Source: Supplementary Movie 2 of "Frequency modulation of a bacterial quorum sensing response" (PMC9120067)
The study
In quorum sensing, bacteria release small signal molecules (autoinducers) that change group behaviour above a threshold. In S. meliloti the enzyme SinI makes the autoinducer; sinI transcription requires the activator SinR, and the autoinducer receptor ExpR also acts on the sinI promoter. The authors use fluorescent reporters to follow sinI promoter activity in single cells of growing colonies.

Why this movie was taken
It shows a wild-type colony (with ExpR), to be compared with a colony lacking ExpR in another movie. Cells were washed to remove accumulated autoinducer and grown on an agarose pad at 30 °C. Left: mVenus expressed from the sinI promoter, false-coloured with a 'red fire' lookup table (dark blue low, through purple and red, to yellow high). mVenus is stable, so brightness reflects past as well as current expression. Right: phase contrast of the same colony. The strain also carries mCherry and mCerulean reporters, not shown. Images were taken every 20 min; no clock or scale bar is visible in the frames supplied.

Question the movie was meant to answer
How does sinI promoter activity vary between cells and over time as a wild-type colony grows?

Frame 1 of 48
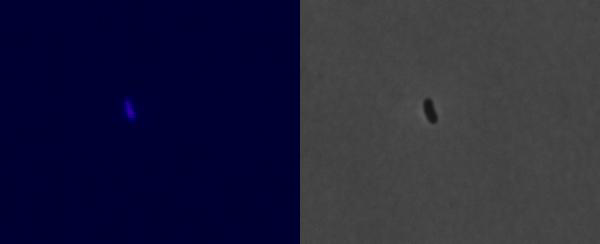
A single Sinorhizobium meliloti cell is about to found a clonal colony, and with it a new autoinducer pool. In this species SinI makes long-chain acyl-homoserine lactones, and SinR must activate the sinI promoter before any SinI is made. From other work, ExpR bound to these lactones boosts sinI transcription, closing a positive feedback loop, while high lactone levels lower sinR expression and so restrain it. Washing removed the accumulated signal, so the loop should start near its low end. The experiment asks whether descendants raise sinI activity together as they multiply, or whether individual cells fire at different times.

At present the founder is one short, slightly curved rod with no neighbour in the field and no obvious constriction, so it is probably early in its division cycle. Its mVenus signal is weak but above background, meaning that the sinI promoter has been at most weakly active. Because mVenus is stable and is lost mainly by dilution through growth, this faint signal could be left over from the pre-culture, reflect basal transcription now, or include some autofluorescence; one frame cannot separate these. With a lone washed cell, lactone around it is probably scarce, so little ExpR-driven boost is expected yet.

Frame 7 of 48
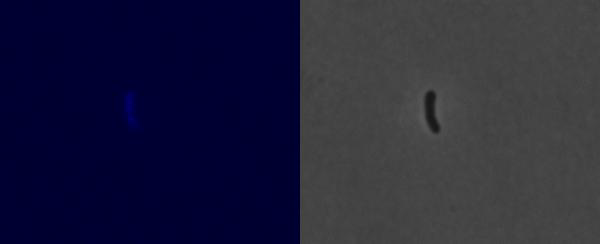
The founder is growing without making enough new mVenus to keep pace, so its sinI promoter is probably silent or nearly so. Over about two hours the rod lengthens steadily by roughly two-thirds at near-constant width, with no visible division, while its mVenus signal fades gradually to less than half rather than in a step. Spreading a stable protein through the growing cytoplasm would lower it to about 60%, so dilution explains most of the fall; bleaching, or poor display of the dimmest signals, probably accounts for the rest. This favours the view that much of the initial signal was carried over from the pre-culture, although weak basal transcription cannot be excluded.

Growth itself shows that the cell is healthy, so the fading is not simply a sign of a dying cell. From other work, S. meliloti elongates at the new pole made by the last division (PMC7822825); these frames do not reveal which end is growing. With no sister cells and probably little lactone nearby, the ExpR feedback loop shows no sign of having engaged.

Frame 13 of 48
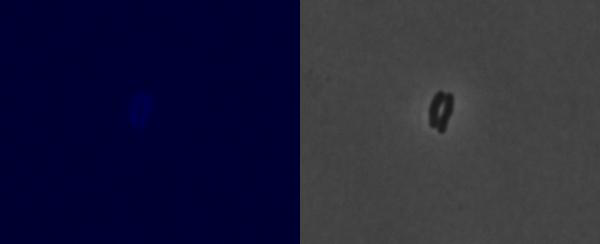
The founder has divided, and both daughters keep growing while their inherited mVenus thins out, so neither yet shows net activation of the sinI promoter. A constriction appeared near mid-cell at about 140 min, and by the next image the sisters had separated and slid partly alongside each other. Each has since lengthened by roughly half, while mVenus has faded to a similar, barely detectable level in both. Division shares out a stable protein without changing its concentration; growth dilutes it, which strengthens the carry-over explanation, with some bleaching still possible.

The daughters extend mainly from the ends created by division, while their outer ends stay nearly in place. This fits the new-pole growth known in S. meliloti, although sliding may contribute. They bow apart in the middle while their ends stay close, probably because polar adhesion or the agarose constrains them as they elongate. Two close neighbours evidently do not suffice to engage the feedback loop here.

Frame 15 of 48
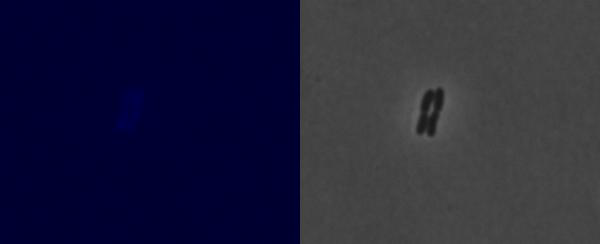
Both daughters are now dividing almost in step, taking the lineage from two cells to four while sinI stays quiet. They kept elongating over these 40 minutes, and by about 280 min each has a clear mid-cell constriction, where the right-hand sister showed only a slight kink 20 minutes earlier. Each pair of new cells still lies end to end, so the frames cannot show whether the cytoplasms are fully separated. Underneath, an FtsZ ring is probably directing wall synthesis inward at mid-cell. The founder constricted at about 140 min, giving a cycle of roughly 140 min; shared birth time and similar growth rates explain the near-synchrony without any signalling.

mVenus remains barely above background and similar in all four compartments. At this growth rate, dilution over 40 min would lower it by only about a fifth, too little to judge here, but a strong burst of sinI expression would probably have stood out. None appears, so the feedback loop still shows no sign of engaging.

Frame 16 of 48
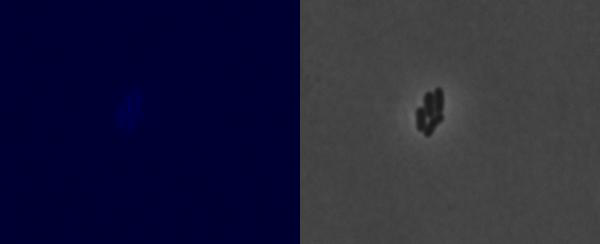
Both divisions are now complete: the end-to-end pairs have broken their straight alignment, making this a microcolony of four separate cells, still with no sign of sinI activation. In the left pair, the new ends have slipped past each other so that the sisters partly overlap side by side. In the right pair, the lower sister has pivoted, its new end swinging outward while its outer end moves little. Once the septum splits, sisters that both grow at their new poles would push against each other. Probably that force, together with friction or adhesion to the agarose and neighbours, makes a straight pair slide or buckle, giving a compact cluster without any need for motility.

mVenus stays barely above background and similar in all four cells, so division has not triggered a detectable pulse in any one. Lactone from four cells may be shared at close range, but either it is still too scarce or SinR is not yet driving sinI enough to register.

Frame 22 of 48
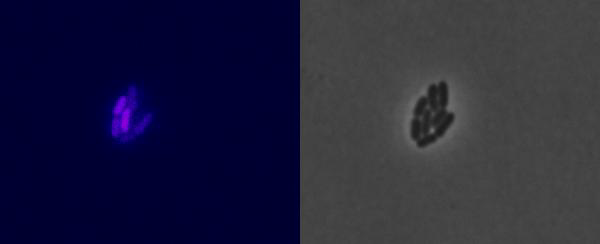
The sinI promoter has now switched on, cell by cell rather than across the colony. mVenus first jumps in one cell, the upper sister of the left pair, at about 320 min. It then nearly levels off, suggesting a burst followed by weaker synthesis balanced against growth. The pivoted lower cell of the right pair follows at about 360 min, and the left pair's other sister around 380 to 400 min. The fourth cell's lineage remains nearly dark.

Division then takes four cells to eight by about 420 min, and the halves of the first responder differ: its lower daughter brightens strongly while its upper one stays dim. Equal sharing of stable mVenus would not produce that, so the lower daughter probably made a fresh burst. The left cell's daughters also brighten sharply within 20 minutes.

Touching sisters should share similar lactone, so these staggered starts point to differences inside cells, probably chance fluctuations in scarce SinR. ExpR feedback may enlarge or promote later bursts, but this movie alone cannot show that.

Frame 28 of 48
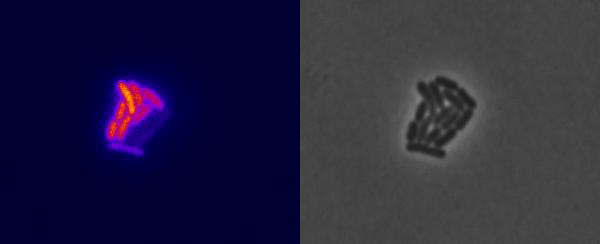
The sinI promoter is now active in about half of the colony, and the mosaic follows family lines. By about 460 min the upper daughter of the left cell overtakes its relatives; it brightens until about 500 min, then roughly holds its mVenus while elongating, so synthesis must continue to offset dilution. The first responder's dim upper half also fires, from about 460 min, and divides by 500 min into two bright upper right cells. The end cell lying across the colony's base follows more weakly from about 500 min.

Division takes the colony from eight to about fourteen cells. The seven clearly bright ones all descend from one of the founder's two daughters. The other daughter's side stays dim apart from the base cell, and the fourth lineage, lying along the upper right edge and in the flank, has still not visibly fired. Sisters can diverge: after the central cell divides by about 500 min, its outer half stays dimmer while the inner one brightens.

Cells along the lower right flank keep growing yet stay dim, so poor growth does not explain their silence. Accumulating lactone acting through ExpR may make firing likelier and stronger, but these touching dim neighbours suggest that a cell also needs its own SinR-driven trigger, which close kin may partly share.

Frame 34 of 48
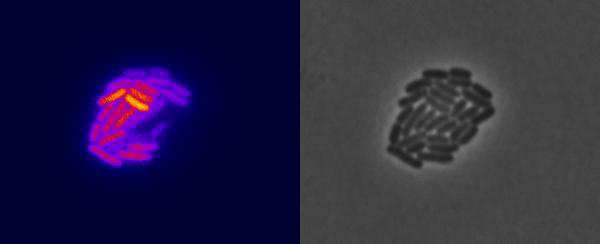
The sinI promoter is behaving as bursts that start and subside in separate lineages, rather than a switch that stays on. The brightest cell divides by about 560 min into equally bright daughters, as expected for a shared stable protein. The inner one climbs to 600 min and stays high, so it must still be making mVenus, while the outer one slips from about 640 min.

The central and left cells fade as they elongate and divide, and so does the outer of the two upper right cells, so their synthesis has fallen below dilution; a daughter of the inner one instead brightens slightly. Meanwhile the founder's quieter side begins to respond. The weak cell across the base divides by about 580 min and both daughters brighten by 640 min. A neighbouring flank cell follows at 640 to 660 min, though the outermost flank cells stay dim.

The colony has doubled in area in 120 min, so lactone has probably risen, yet cells are not converging on one high level. Intermittent SinR supply probably still sets the timing; lactone-dependent repression of sinR could contribute to the fading, but staggered new starts argue against a uniform shutdown.

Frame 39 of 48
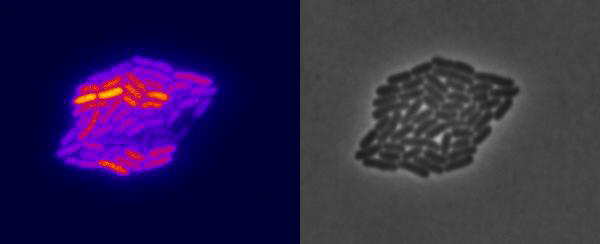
Lineages can fire the sinI promoter again after fading. The outer daughter of the former brightest cell loses about a quarter of its signal as it elongates, divides by about 720 min, and then both its daughters brighten together to become the colony's strongest by 760 min. Their inner relative reverses role: it dims while elongating and divides by about 740 min into less bright daughters, so its synthesis has dropped below dilution.

Shorter or weaker episodes occur elsewhere. A steep cell in the left interior brightens by 700 min, then fades as it lengthens, and one cell at the base climbs from 720 min. The cell at the upper right tip nearly doubles its signal between 660 and 700 min; by its position it descends from the fourth of the original four cells, so that lineage, dark for so long, had kept its ability to fire. The parallel rise in new sisters suggests that they inherited a shared trigger, perhaps SinR. Several rises follow division, but these few cases cannot establish cell-cycle control.

The colony grows from roughly 30 to 50 cells, and most remain at low or intermediate mVenus. More lactone may favour repeated bursts through ExpR, but it has not synchronised them.

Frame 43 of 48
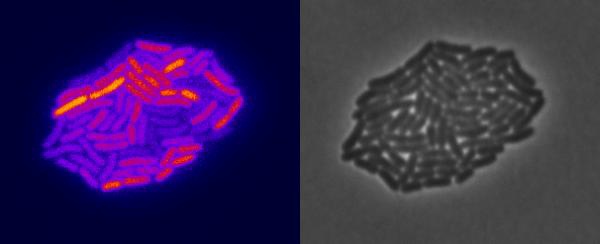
The sinI promoter keeps firing in new places while older bursts run down, so the mosaic shifts rather than fills in. Of the brightest sister pair, the outer cell climbs until about 800 min while the inner one levels off; both then dim as they elongate, so their mVenus synthesis has probably dropped below dilution at a similar time. Meanwhile a cell in the upper interior, already rising at 800 min, climbs steeply by 820 to 840 min, and a top-edge cell nearly doubles its signal by 820 min. At the right-hand tip, a cell from the outermost flank, long among the dimmest, divides by 760 min; one daughter brightens steadily through 820 min while its sister remains much dimmer. A dim history therefore does not prevent firing.

Edge cells probably sit in lower lactone than interior ones, yet some fire while a central-right group stays dim. Colony position alone therefore cannot explain who fires, which again fits a trigger inside each cell, probably SinR.

The bright central cell stays high while lengthening, so it was still making mVenus, and divides by 840 min into two bright daughters, the outer slightly brighter. The colony has grown by nearly two-thirds while its average mVenus has barely changed, so scattered bursts together roughly balance dilution; rising lactone may favour firing but still does not synchronise it.

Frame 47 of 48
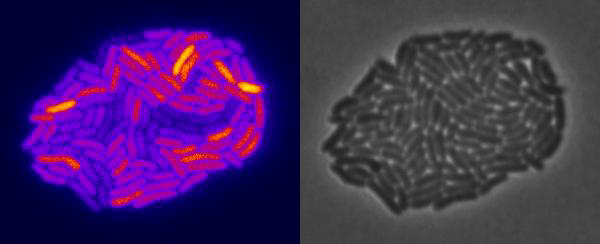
The sinI promoter is still firing in separate pulses, and related cells now part ways within one generation. At the right-hand tip, two edge cells divide by 860 min and all four daughters are bright by 880 min, as expected if sisters inherit a shared trigger. Their histories then split: the outer upper daughter climbs to become the colony's brightest by 920 min, its sister dims slightly after 900 min, and the lower pair fades as it grows, so its synthesis has probably fallen below dilution.

The upper interior cell keeps brightening while lengthening undivided, so it is making mVenus faster than growth dilutes it, and the cell alongside follows. A previously dim cell on the lower left flank also rises by 900 min.

The central pair fades, and the central-right group stays dim. Colony area grows by just over half in 80 min, a doubling time near 125 min, so neither crowding nor sinI activity has visibly slowed growth. More producers probably means more lactone, yet timing remains cell-specific, consistent with scarce SinR.

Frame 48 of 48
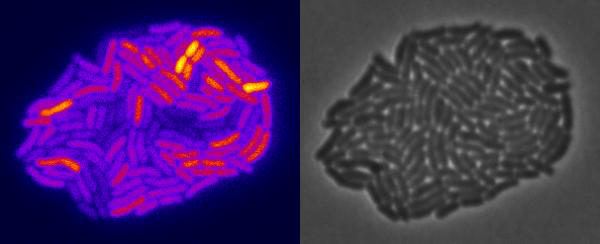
The sinI promoter ends the movie as it has run since its first bursts, in separate pulses within a growing colony. The upper interior cell divides by 940 min into two similarly bright daughters, and the cell alongside divides too. A cell inside the right-hand tip brightens, as does a steep cell left of the dim central-right group, so new mVenus is outpacing dilution there. The brightest tip cell stays as bright while lengthening and pivoting; growth alone should have diluted its mVenus by about 10% in 20 min, so its promoter is probably still active. A moderately bright cell on the lower right divides into two similar halves, while the central-right group remains dim.

In almost 16 hours, one washed founder has produced about 150 cells, most with modest mVenus and a changing minority bursting. Scarce SinR probably sets when each cell fires. Lactone acting through ExpR may raise burst frequency or size, which the colony lacking ExpR can test.

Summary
S. meliloti makes its autoinducer, a lactone, with SinI. SinR must activate the sinI promoter; from other work, lactone-bound ExpR strengthens transcription, while higher lactone represses sinR (PMC5977203). In this movie one washed founder loses its faint, probably carried-over mVenus as it grows, constricts at about 140 min, and gives four cells by 300 min, still without visible activation. The promoter first fires in one cell at about 320 min, then in relatives at 360 to 400 min. By 540 min seven of about fourteen cells are clearly bright, all descended from one founder daughter; the other side is dim apart from a weak cell at the base. That side fires later, at about 600 to 840 min, while older bursts fade by dilution and some lineages fire again, as in the sister pair bright from 760 to 820 min. By 940 min about 150 cells form a mosaic of modest mVenus with a few bright cells. Average mVenus climbs until about 540 min, then stays nearly level, so scattered bursts balance dilution. Colony area doubles in about 140 min at first and about 120 min after 420 min. Scarce SinR probably sets the timing; lactone feedback may tune it.

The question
SinI promoter activity varies strongly between neighbouring cells and over time within a lineage: it begins after a quiet period, rises in separate pulses, subsides and can return, without visible synchrony. The movie answers this descriptive question clearly in kind, but only partly in quantity. Frames 1 to 16 show the decline and quiet phase, frames 17 to 28 the staggered onsets, and frames 28 to 48 the shifting mosaic. In the movie of a colony lacking ExpR, cells also fire early, but later firing is rare and weak and the signal dilutes almost to background. At the same colony size the wild type is more than ten times brighter on average, if both movies share a display scale. So ExpR is not needed for a pulse, but probably makes pulses frequent enough to sustain expression. Stable mVenus makes onsets clearer than endings, and light from bright neighbours can inflate dim cells. One colony of each kind, without measured lactone or SinR, cannot show what causes the pulses.

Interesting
First, new sisters often brighten together and diverge later (720 to 760 min, 860 to 920 min). They may inherit a shared trigger, such as SinR or its mRNA, that decays within about a generation. The pattern is moderately sure, the cause a guess; the first responder's halves already differ at 420 min. Tracking lineages with a tagged SinR, and comparing sisters with equally close non-sisters, would test it.

Second, activity at 540 min splits between the descendants of the founder's two daughters, and a central-right group is dim at 940 min despite bright neighbours. A low state may be inherited for a few generations, or this may be chance. It is not permanent: the long-dark fourth lineage fires at the upper right tip at 660 to 700 min, and an outermost flank lineage by 800 min. Tracking many colonies against a random-firing model would tell.

Third, several bursts follow division. Replication of sinR or sinI, or polar inheritance, could favour firing then, but the few cases make this weak evidence. Aligning promoter activity, calculated from mVenus and growth, to division and replication markers would test it.

